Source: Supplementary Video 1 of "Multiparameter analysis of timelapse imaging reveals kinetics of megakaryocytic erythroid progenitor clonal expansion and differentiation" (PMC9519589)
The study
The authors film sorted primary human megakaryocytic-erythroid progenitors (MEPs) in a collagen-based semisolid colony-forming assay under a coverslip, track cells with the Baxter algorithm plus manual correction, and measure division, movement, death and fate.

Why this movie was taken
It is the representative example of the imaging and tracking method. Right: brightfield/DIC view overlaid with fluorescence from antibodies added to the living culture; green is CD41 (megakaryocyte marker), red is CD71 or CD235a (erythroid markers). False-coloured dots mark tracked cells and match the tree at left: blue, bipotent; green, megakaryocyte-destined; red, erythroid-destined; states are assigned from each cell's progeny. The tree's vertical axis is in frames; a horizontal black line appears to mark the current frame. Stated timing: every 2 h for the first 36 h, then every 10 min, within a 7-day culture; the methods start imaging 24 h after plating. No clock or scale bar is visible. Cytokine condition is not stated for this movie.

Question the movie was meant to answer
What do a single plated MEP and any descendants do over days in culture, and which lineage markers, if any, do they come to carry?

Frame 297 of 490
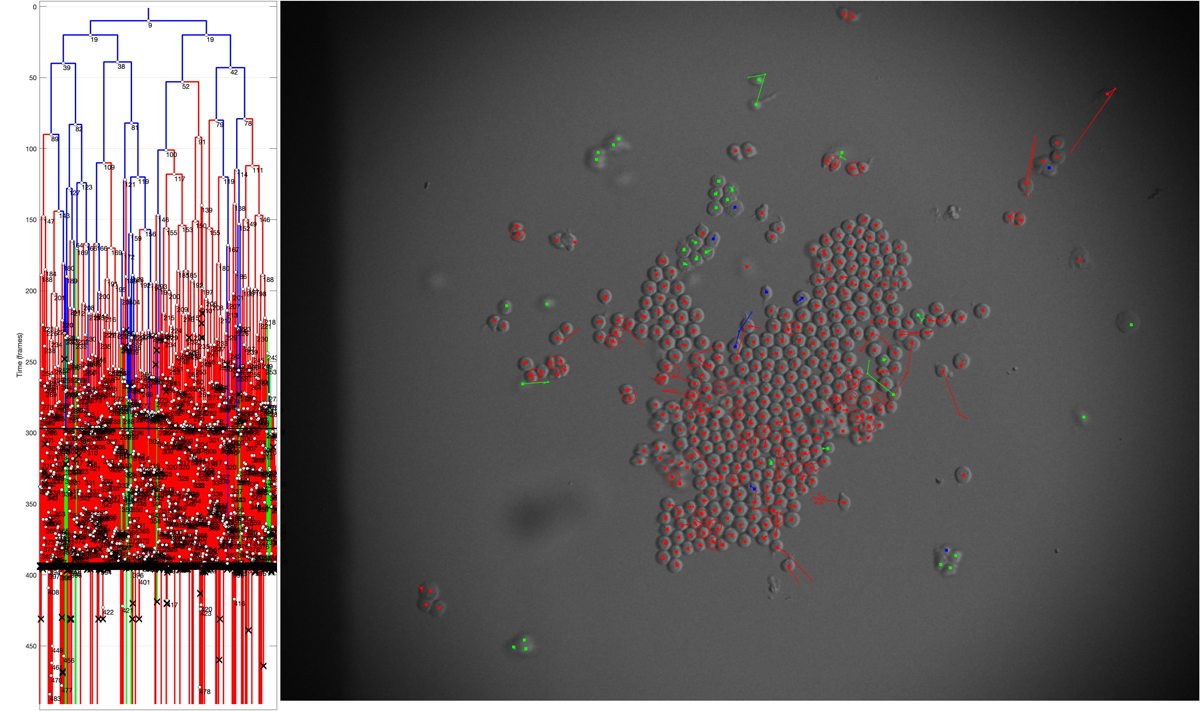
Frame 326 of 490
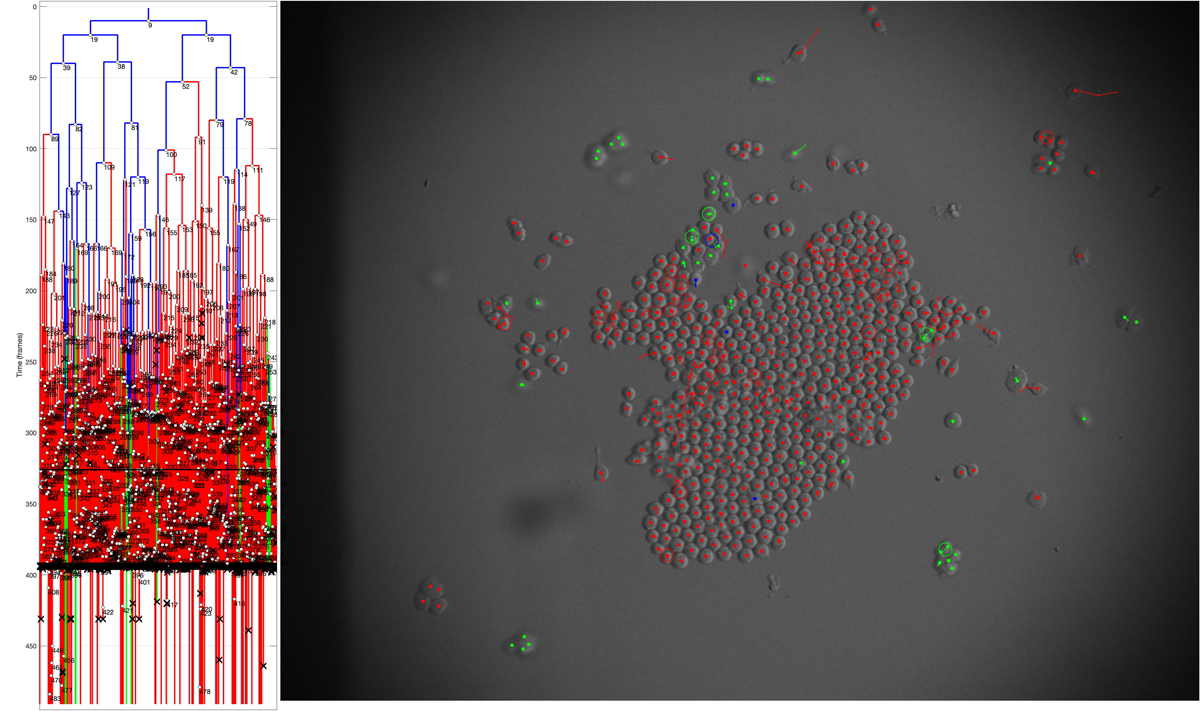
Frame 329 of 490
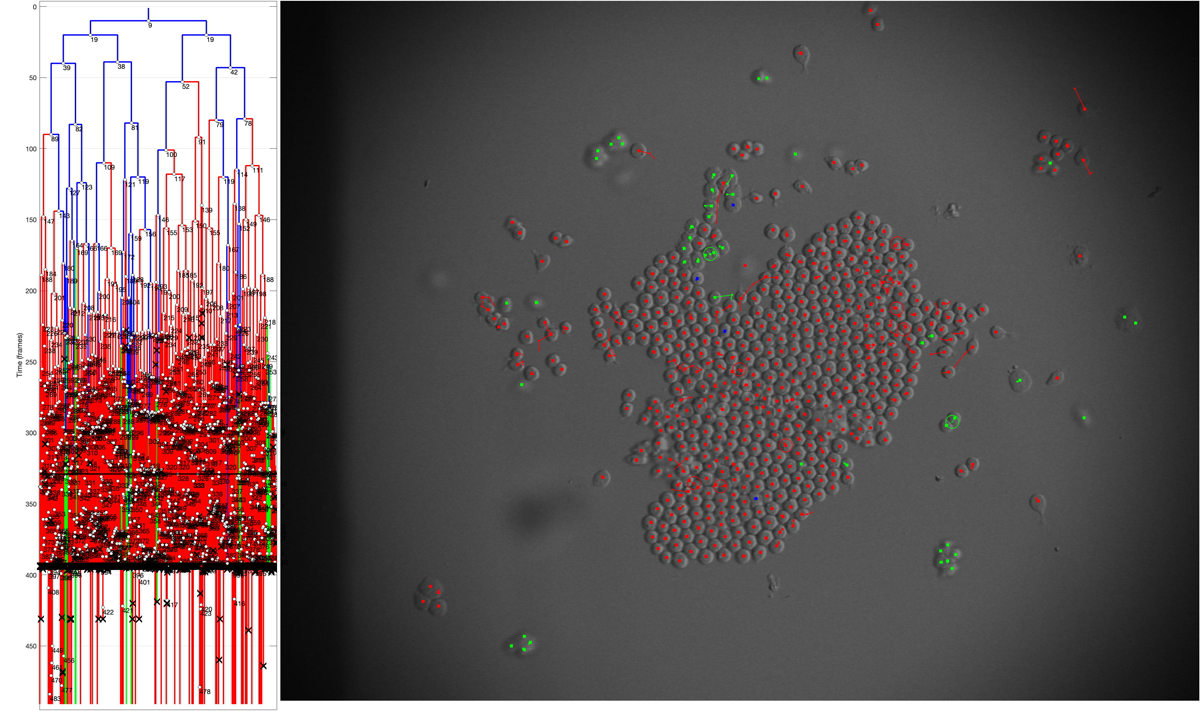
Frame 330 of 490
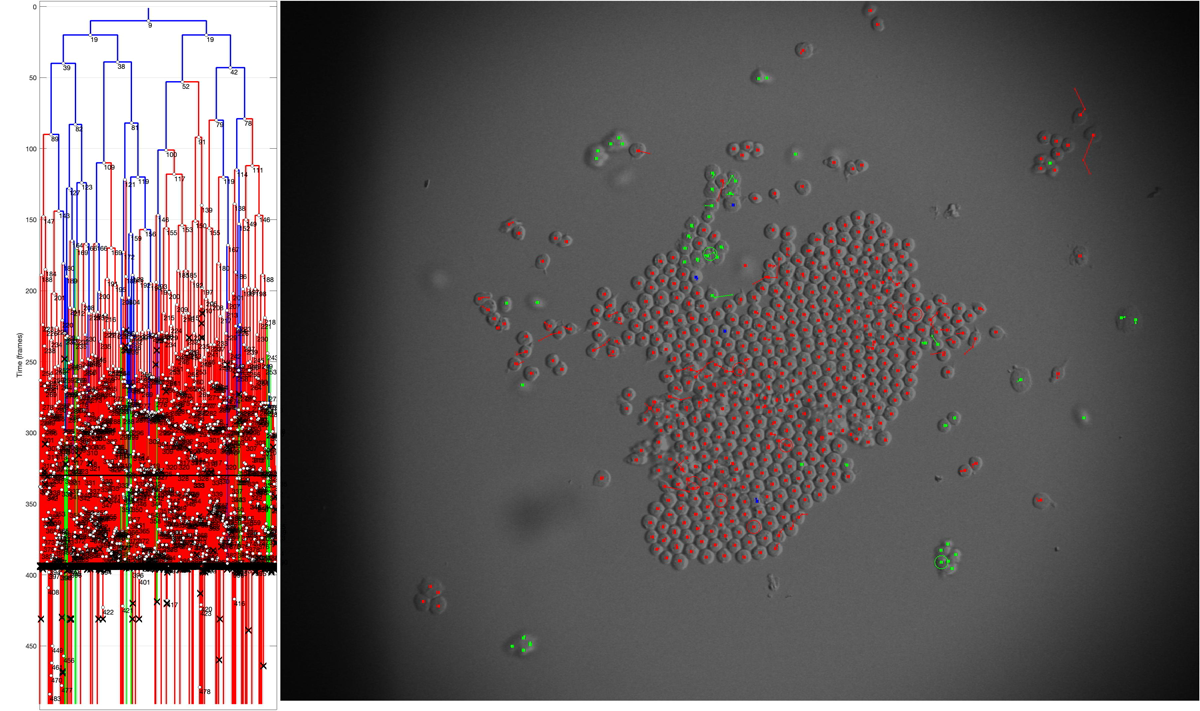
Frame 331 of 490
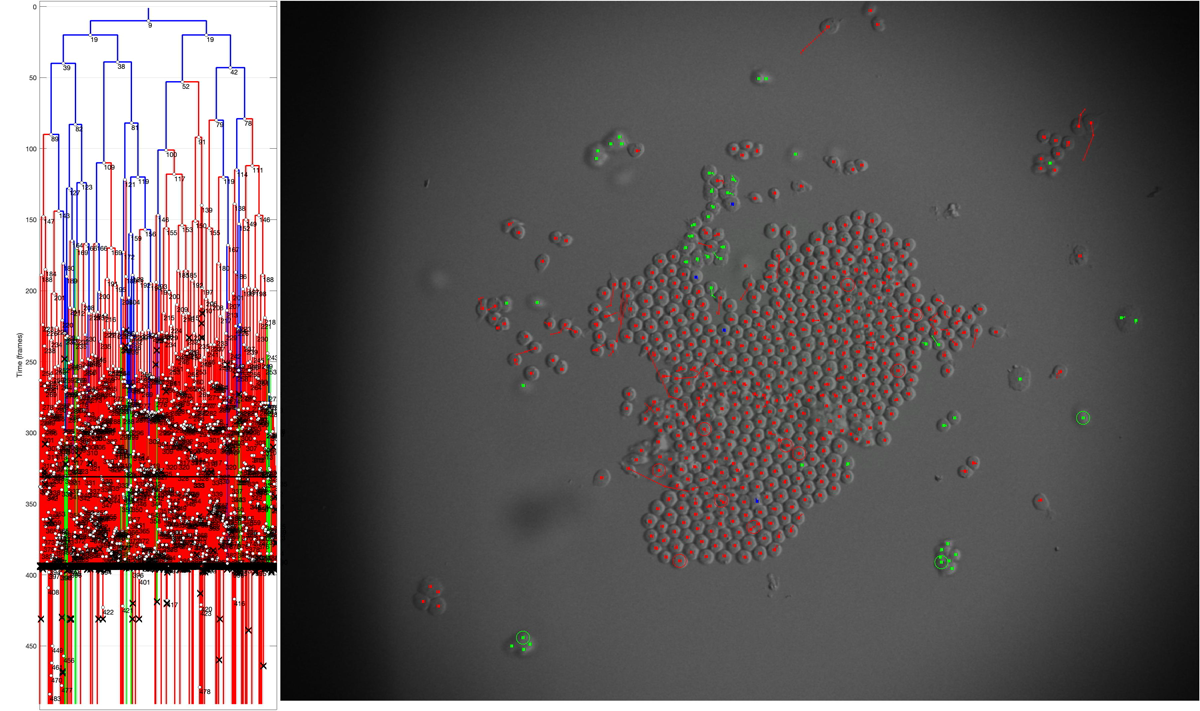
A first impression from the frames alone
One megakaryocyte-destined cell appears to reverse cleavage twice, growing between attempts, and the tracker scores it as two daughters. Seen across my notes: the cell crawls, rounds up, is two-lobed at frame 270 and single at 271. It enlarges, rounds at 320-321, is cleft at 322-327, and lies under one smooth outline by about 336-340. It later bears CD41 and neither divides nor enlarges further. Established knowledge: endomitosis proceeds by late cytokinesis failure. Inference: this is two successive endomitotic cycles within a traced family. The first cleft is as brief as one frame and the second lasts several frames, so furrow stability may differ between rounds. A lineage tree that records such events as births would overcount megakaryocyte cells and under-report polyploidy.

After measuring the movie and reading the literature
One megakaryocyte repeatedly starts dividing, then rejoins itself
In one human megakaryocyte-destined cell, two attempts to split (and probably a third) each ended with the cell back under a single outline, and the tracking scored one of these failed divisions as two daughters.

What was not tested comes first: no nuclear, membrane or DNA signal was recorded, so endomitosis (mitosis without separation, by which megakaryocytes become polyploid) is inferred from shape alone. Everything below concerns one cell.

The cell, isolated at the right, crawls, rounds at frames 267-269, has two lobes at 270 and one outline from 271. It grows in place. At 320 it rounds again; at 322-323 it has three or four lobes, at 324-327 two with a sharp cleft, and by 336-350 it is one smooth disc. The first reader missed a third event: round at 424-427, lobed at 429-430, round by 432 and single to the end. The reader's statement that it does not enlarge after the second event is also wrong: median area goes 543, 815, 955, 1284 pixels, then stays at 1280 after the third. Halo may inflate the 1284. CD41 rises from about frame 370.

Of the two events before tracking ended, one was scored as a birth, leaving two dots in one outline until 394. The paper says tracking ran until cells 'visibly began endomitosing', so this birth appears to depart from its rule. Of 12 births viewed, 1 clearly re-fused, at least 2 kept two bodies and the rest could not be judged. A bias in the published counts is possible, not shown.

Repeated furrow regression is the best explanation: strong for round 2, weaker for round 1 (one frame) and round 3 (irregular, no growth afterwards). Evidence against my reading: the automatic shape measure did not detect the clefts, area rose only 1.17-fold across round 2, and no other cell in the movie showed the event clearly. At the stated 10 min per frame, the first two events would be only about 9 h apart. Times printed on Fig. 1f, matched by eye, suggest 25-30 min per frame and a gap of about a day, near the paper's 25.5 h cycle. Because the interval is uncertain, no claim about furrow stability is kept.

Furrow regression in megakaryocytes is known (cited). PMC11090133 says, citing earlier work, that only the first endomitosis furrows; here a second observed event shows a deep cleft. Starting ploidy is unknown and the key primary paper could not be opened. Figs 1, 2, upper 6 and the legends file were examined; Figs 3-5 were not. This is a new case of a known kind, with a caution for lineage trees.

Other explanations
1) True division with daughters pressed together or overlapping in depth (round 2, about 8%): for, no membrane marker; against, the border vanishes, one smooth disc lasts to 427 and rounds up as one body. 2) Complete division then fusion (2-3%): two separate bodies are never seen, but a midbody could not be. 3) Blebbing, motility or a protrusion (round 1 about 20%, round 3 about 35%): for, the cell had been crawling before round 1, and round 3 is irregular with CD41 gathered on one side at 431; against, both follow smooth rounding. 4) Neighbour passing or focus artefact (under 2%): the cell is isolated in every crop. 5) A difference in furrow stability between rounds: not supported; one cell, one-frame sampling and an uncertain interval that may change near 393-396, where frame differences jump.

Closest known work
Nearest opened: PMC11090133 (passages): human hepatocyte organoids regress their furrow late in endomitosis; it also states, citing Geddis 2007 and Gao 2012, that megakaryocytes furrow and regress in the first endomitosis and show no ingression later. Same: regression. Differs: cell type; here one megakaryocyte shows a deep cleft in the second observed event, and lobing in a third. PMC3021501 (passages): furrow regression in Dami megakaryoblastic cells, with time-lapse; cites Geddis 2007 and Lordier 2008 for megakaryocytes. Differs: cell line, CIB1 overexpression; repeated events in one cell not seen in the passages read. PMC3306542 (Gao 2012, D.S. Krause is an author here too): could not be opened. PMC9957731: abstract only, multipolar endomitosis in cancer giant cells. Geddis 2007, Lordier 2008 and Leysi-Derilou 2010 (the last from memory) were not read. What is left as new: one cell with repeated regression inside a published lineage tree.

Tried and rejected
Automatic solidity as a cleft detector: failed on clefts that are visible, so neither its peaks nor its silence count. General double counting: 1 of 12 viewed births, most unresolvable, so no rate is claimed. Looking for the same event in other megakaryocyte sites: three crops showed paired, clustered or out-of-focus cells and no further case. The stated 10 min interval: conflicts with the hours on Fig. 1f, so durations are given in frames. Furrow stability between rounds: dropped.

